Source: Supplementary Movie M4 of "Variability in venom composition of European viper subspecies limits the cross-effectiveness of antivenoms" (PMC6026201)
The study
The authors compare the toxic activities of venoms from two European vipers, Vipera aspis and Vipera berus, on cultured neurons and in mice, and test how two horse antivenoms act against them.

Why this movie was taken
It belongs to a set of live recordings of primary rat cerebellar granule neurons, 6 to 8 days in culture, exposed to a reference snake neurotoxin, whole venoms or venom fractions. Here V. aspis venom was separated by size exclusion chromatography, and the neurons received the fraction containing the putative phospholipase A2 (PLA2). Another movie shows the remaining fractions recombined. The picture is a single greyscale transmitted-light view with no fluorescent marker, taken on an inverted microscope with a 63x oil objective. The printed clock runs from 0 to 90 min over 7 frames (about 15 min apart if evenly spaced). The dose of the fraction and the scale are not given in the main text.

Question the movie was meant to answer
Does the PLA2-containing fraction change the appearance of the neurons or their neurites over time, and if so, how, when and where?

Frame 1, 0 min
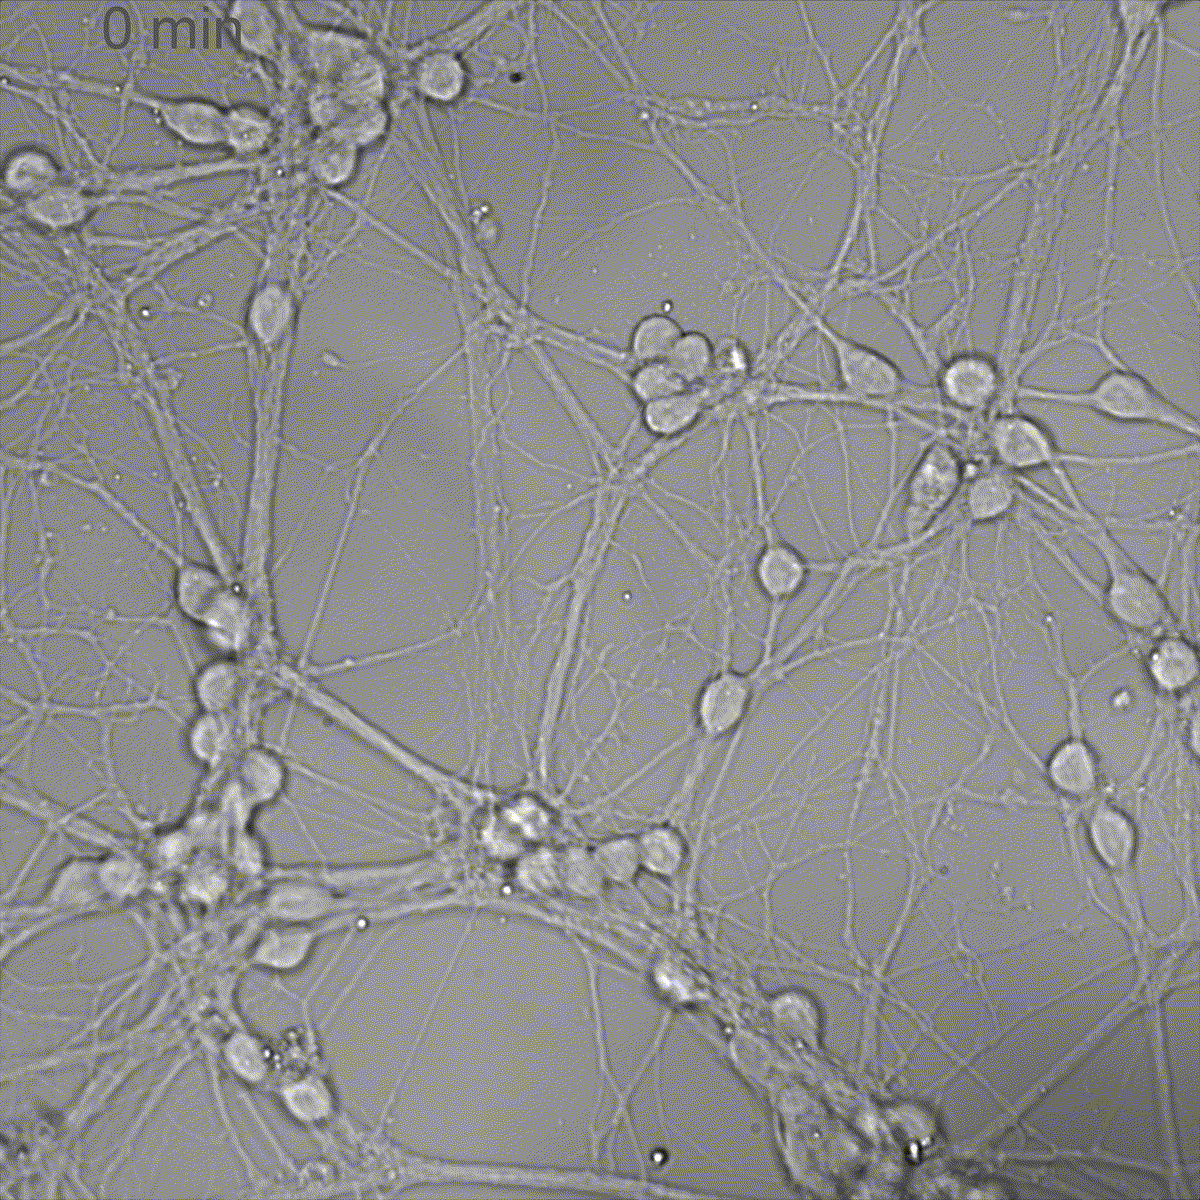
These are cerebellar granule neurons, small glutamatergic cells that in culture rebuild a network: rounded or spindle-shaped somata gather in clusters, and their neurites bundle into thick fascicles or spread as fine single branches between them. Axons form release sites along their length, where synaptic vesicles fuse with the plasma membrane and are then retrieved, so the membrane must stay intact and its lipid composition balanced. A secreted PLA2 cuts phospholipids into lysophospholipids and fatty acids. In other work, neurotoxic snake PLA2s drive vesicle fusion, impair retrieval and let calcium in, and neurites of cultured neurons swell into discrete bulges. The experiment asks whether this viper fraction does something similar.

At 0 min the network looks largely healthy. Most somata have smooth, sharp outlines, the fascicles are continuous and taut between clusters, and the fine neurites are thin and even, with only occasional small varicosities and no obvious rows of rounded swellings. A few bright, irregular cells within the clusters, one vacuolated-looking soma and a patch of vesicular debris beside two cells were already there, probably from ordinary cell loss in culture, so they should not be credited to the venom later. Contrast here comes from refraction, so it shows shape, not synaptic activity or calcium.

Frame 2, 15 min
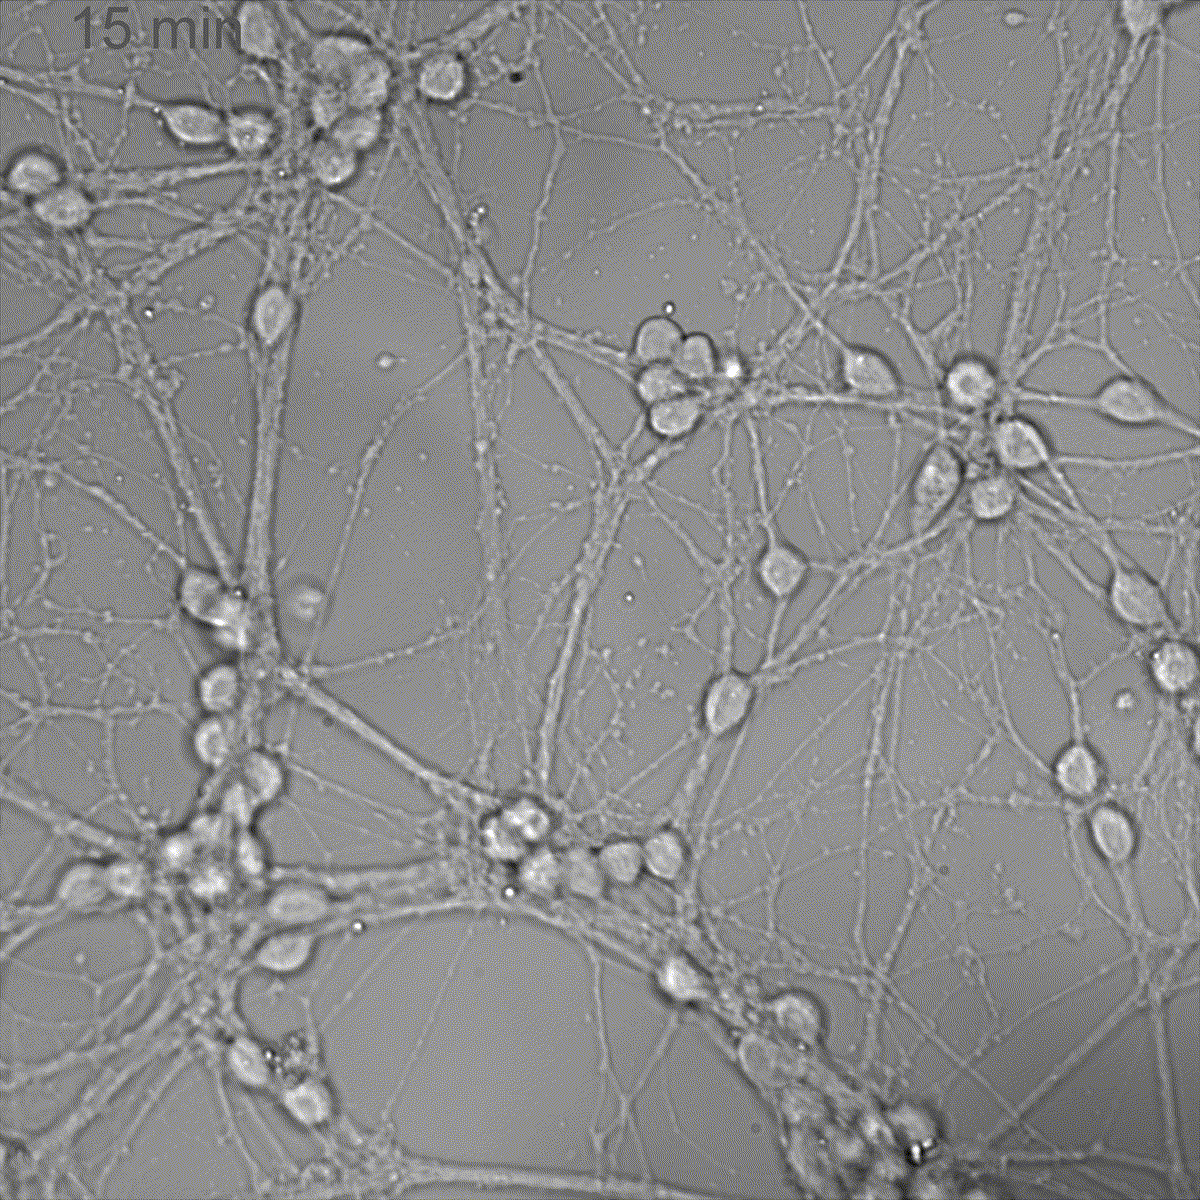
The thinnest neurites react first. Within 15 min, many fine branches that were smooth now carry small rounded swellings. The change is clearest in the sparse mesh above the central cluster, where delicate branches have become rows of beads and some stretches look like separate dots. The thick fascicles still run unbroken between clusters, though some look rougher along their edges, and the somata stay in place without obvious blebbing or lysis. Their slightly crisper outlines and interiors could be mild shrinkage or a small focus shift, but refocusing alone would not turn smooth branches into beads.

This fits a PLA2 acting on membrane: thin processes have a lot of surface for little volume and, if axonal, many release sites. Lysophospholipids and fatty acids probably promote vesicle fusion and calcium entry, so membrane and water collect locally. General osmotic or cytoskeletal stress could also bead neurites, and no untreated control is shown here. Whether the dotted branches are severed or joined by threads too thin to resolve is unclear.

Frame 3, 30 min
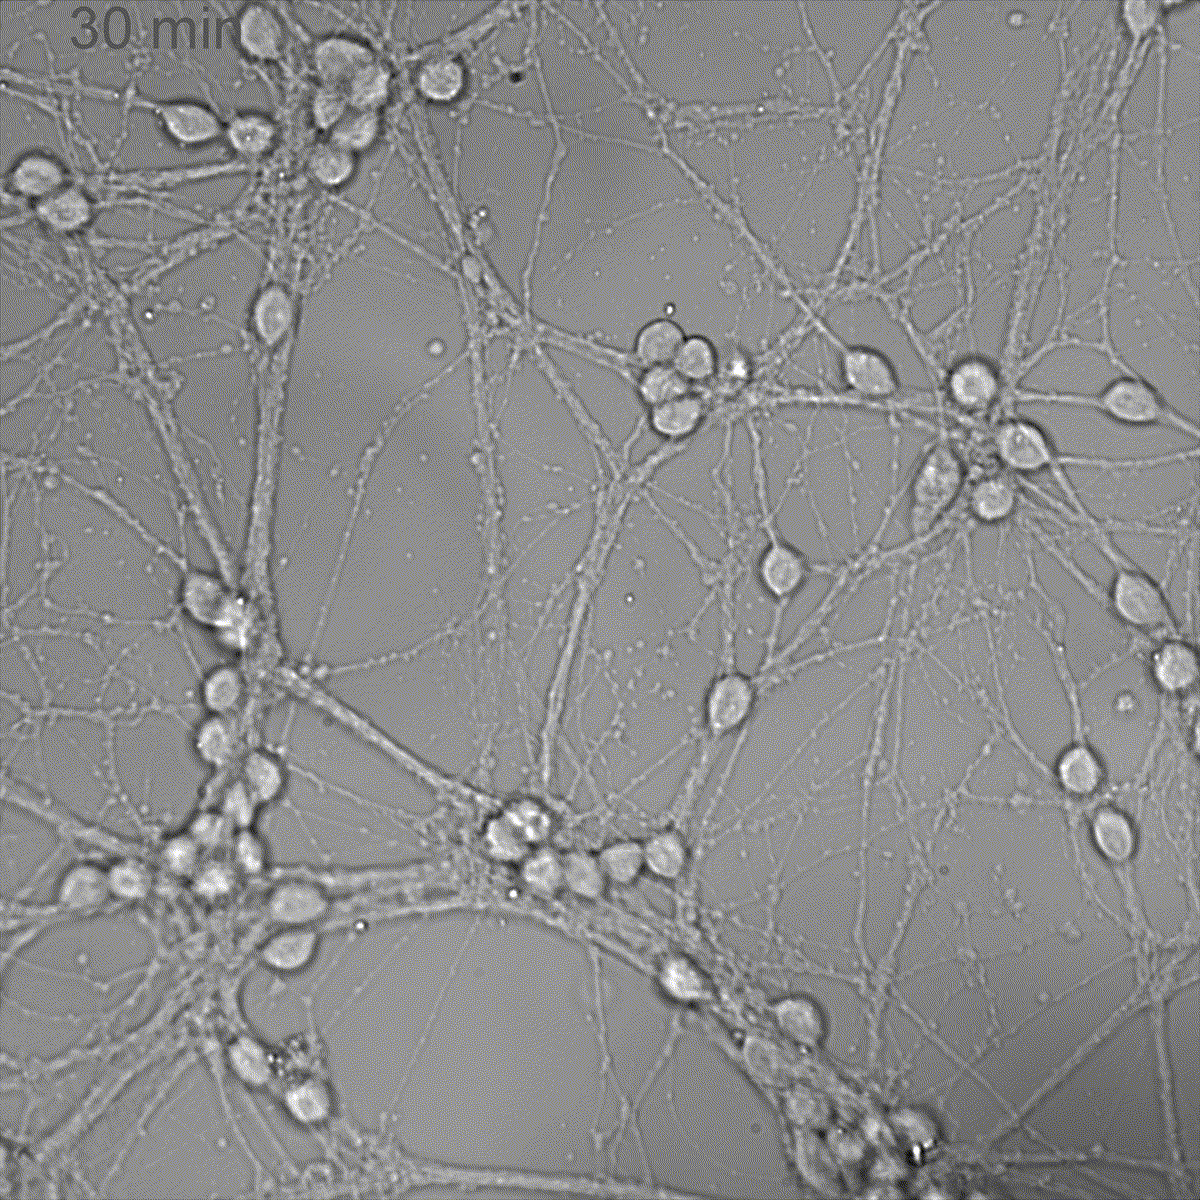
The swelling is spreading from the finest branches into the bundles. Between the two lower-left clusters, neurites that looked fairly even at 15 min now carry closely spaced beads, and the fascicles, including the fan of neurites below the left-hand cluster, have become lumpy and granular. They still span the gaps between clusters, so the network has not detached or collapsed. A bundle probably lags because its many axons are packed together, which slows access of the enzyme and hides small swellings until enough fibres are affected. Sharper focus may exaggerate the texture, but the new beads along single neurites are harder to explain that way.

The somata stay anchored with closed outlines and no clear blebbing or lysis, but they are narrowing: isolated cell bodies now cover about 84% of their starting area. Neurons given the other venom fractions also narrow, to about 89% by this time, so most of this probably comes from the recording conditions, such as slowly rising osmolarity, rather than from this fraction. The spindle-shaped cells are still about as elongated as at the start. The beading is therefore the change that can be linked to this fraction so far, and it suggests local membrane and calcium disturbance rather than general lysis, although beading alone cannot identify PLA2 activity as the cause.

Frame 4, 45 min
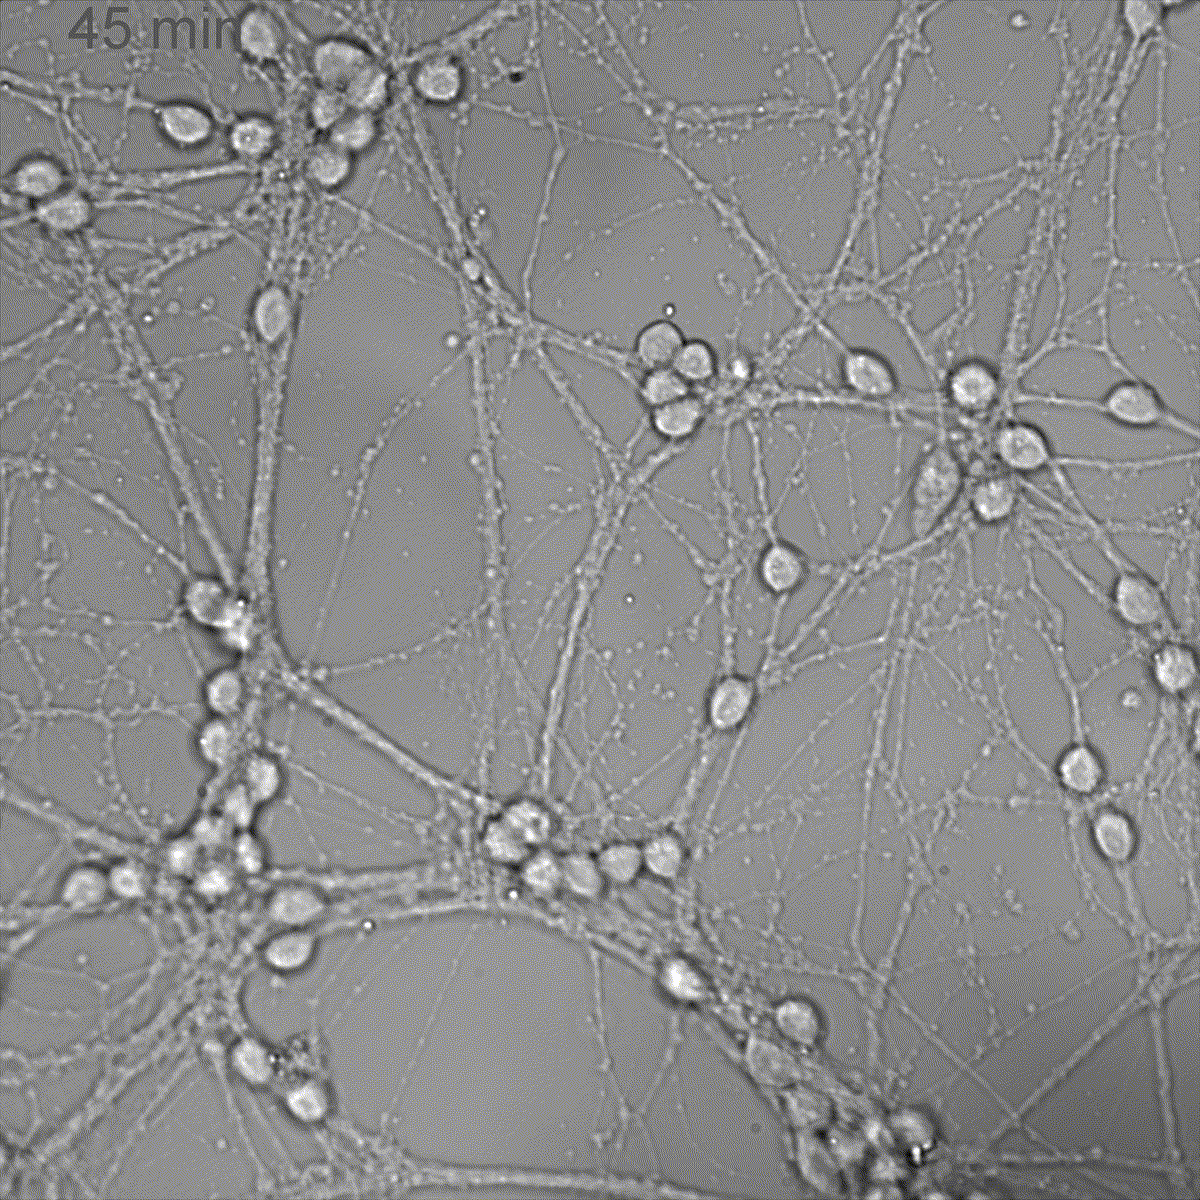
The single neurites are still breaking up into beads, while the bundles hold. In the fine meshes above the central clusters more of the branches have become rows of dots, and bead-like spots across the field rise by about 15% over this interval, about as much as in the previous one. The single branches between the two lower-left clusters stay beaded and none visibly smooths out. In the thick fascicles and the fan below the left-hand cluster, by contrast, the number of swellings hardly changes.

Lasting swellings argue against a brief osmotic shock followed by volume recovery. They fit a continuing membrane disturbance, with lysophospholipids and fatty acids probably still present and calcium or vesicle retrieval not restored. The lull in the bundles fits slow access to tightly packed axons.

The cell bodies are contracting too. Isolated somata now cover about three quarters of their starting area, and the tapered ends of several spindle-shaped cells have begun to draw in. Background specks keep their contrast, so focus does not explain it, but neurons given the other fractions narrow almost as much, so the loss of area is not specific to this fraction. The thick fascicles still span the gaps and no soma blebs or lyses. Any loss of function in these beaded neurites would therefore precede cell disintegration, but transmitted light cannot show whether they still conduct or release transmitter.

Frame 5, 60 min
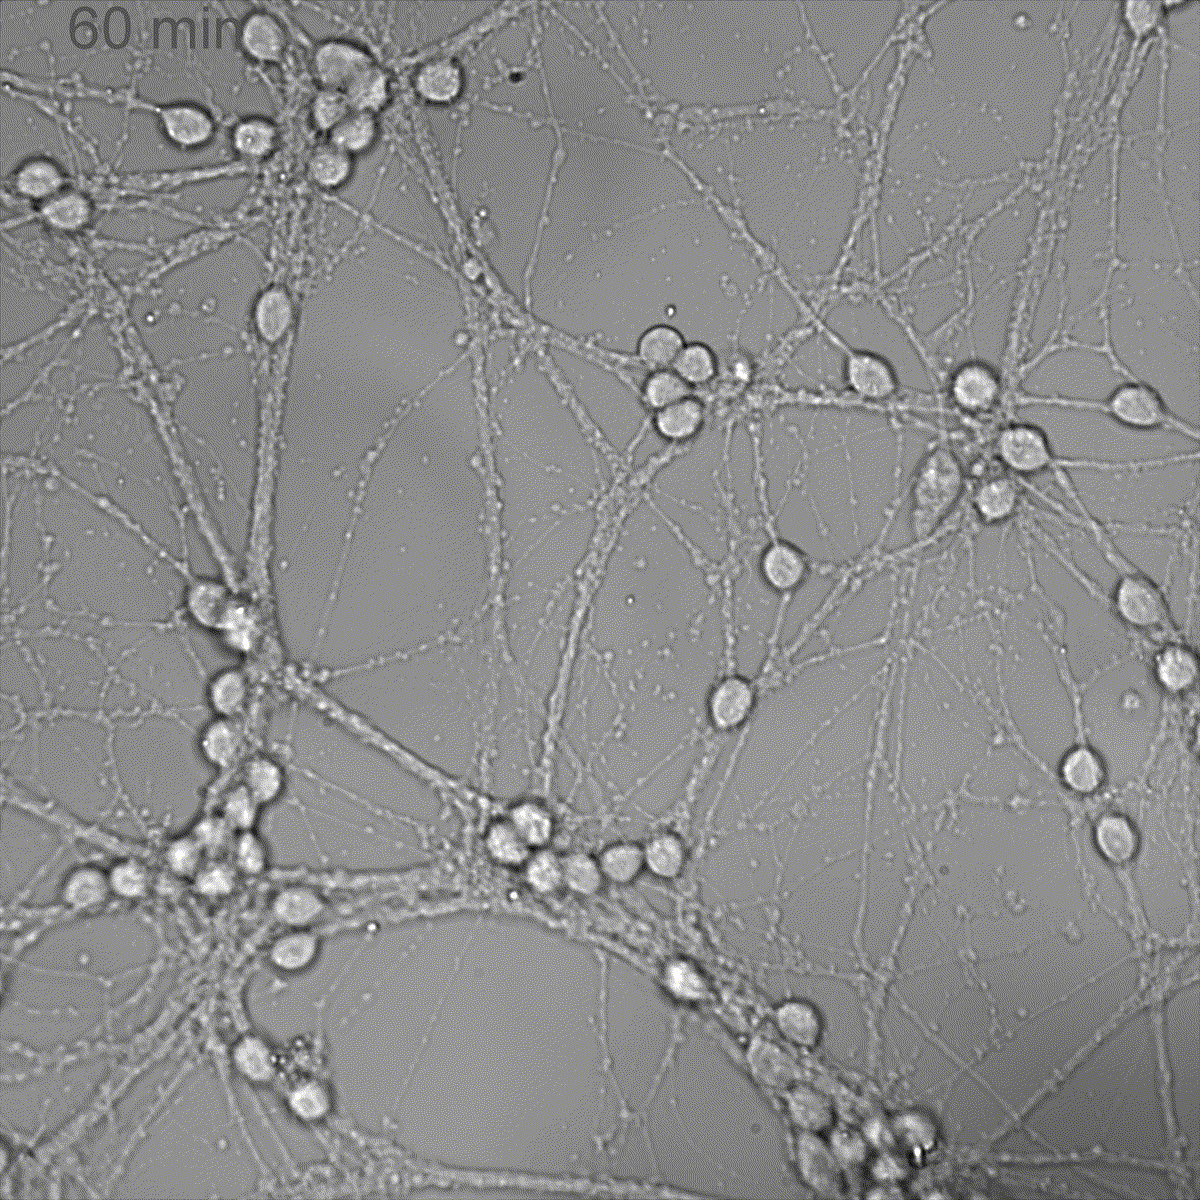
The membrane disturbance is now reaching the most compact bundles, so their lull at 45 min was not the end of the response. The thick fascicle linking the left-hand cluster to the lower central one was still fairly smooth-edged at 45 min; it now has small bulges along its borders, most clearly at its left end. The arched bundle beneath the lower central cluster and the fan below the left-hand cluster are more granular too, each with about a third more swellings than 15 min ago. Focus would not readily add discrete bulges to a straight edge.

This fits the delay suggested earlier for packed axons: enzyme or its lipid products probably accumulate gradually, and outer fibres swell visibly first. Slow calcium overload or cytoskeletal failure could give the same sequence. Single neurites remain beaded without recovery, and the fine meshes gain few new beads.

The spindle-shaped somata are now rounding up: their tapered ends shorten and their median length-to-width ratio falls from about 1.4 to 1.35. Loss of pull from the injured neurites, or of cytoskeletal tension, could do this. The fascicles still bridge the clusters, and the somata stay anchored with closed outlines, so an hour of exposure has produced no visible general lysis.

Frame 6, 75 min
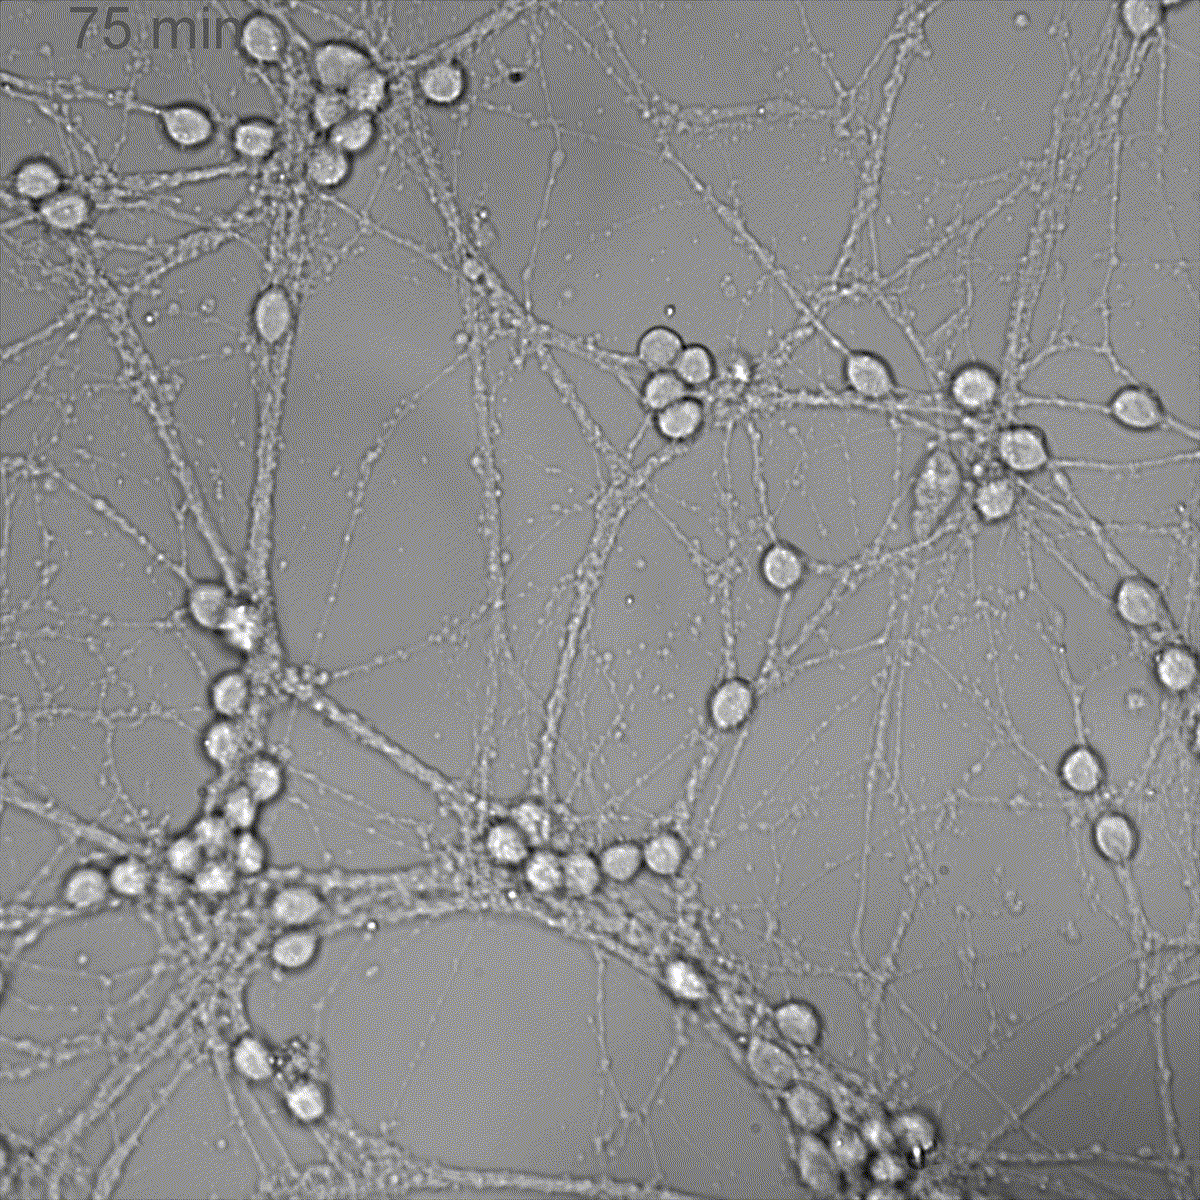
One soma changes abruptly while its neighbours hold. In the lower central cluster, the uppermost cell was bright with a sharp dark border at 60 min; it is now paler, coarsely granular and ragged in outline, although the bright cell touching it keeps its contrast. Background specks also keep theirs, so focus alone is an unlikely explanation. Leakage of cytoplasm through a damaged membrane would lower its refractive contrast, and so could flattening or displacement out of the plane. This cell was already bright and irregular at 0 min, so ordinary cell loss is as plausible as PLA2 damage or calcium overload; one cell cannot decide.

Swelling also continues at the left end of the fascicle leading to this cluster, where the small bulges have grown into a clump of rounded swellings. This suggests membrane and water are still accumulating locally. Elsewhere, single neurites remain beaded without recovery and bundles still bridge the clusters.

The other somata go on contracting, to about two thirds of their starting area, so cells that were pressed together now show separate dark borders. The large vacuolated cell beside the right-hand cluster is an exception: it keeps its elongated outline and about nine tenths of its area. Most somata keep closed outlines, so the response is still not general lysis.

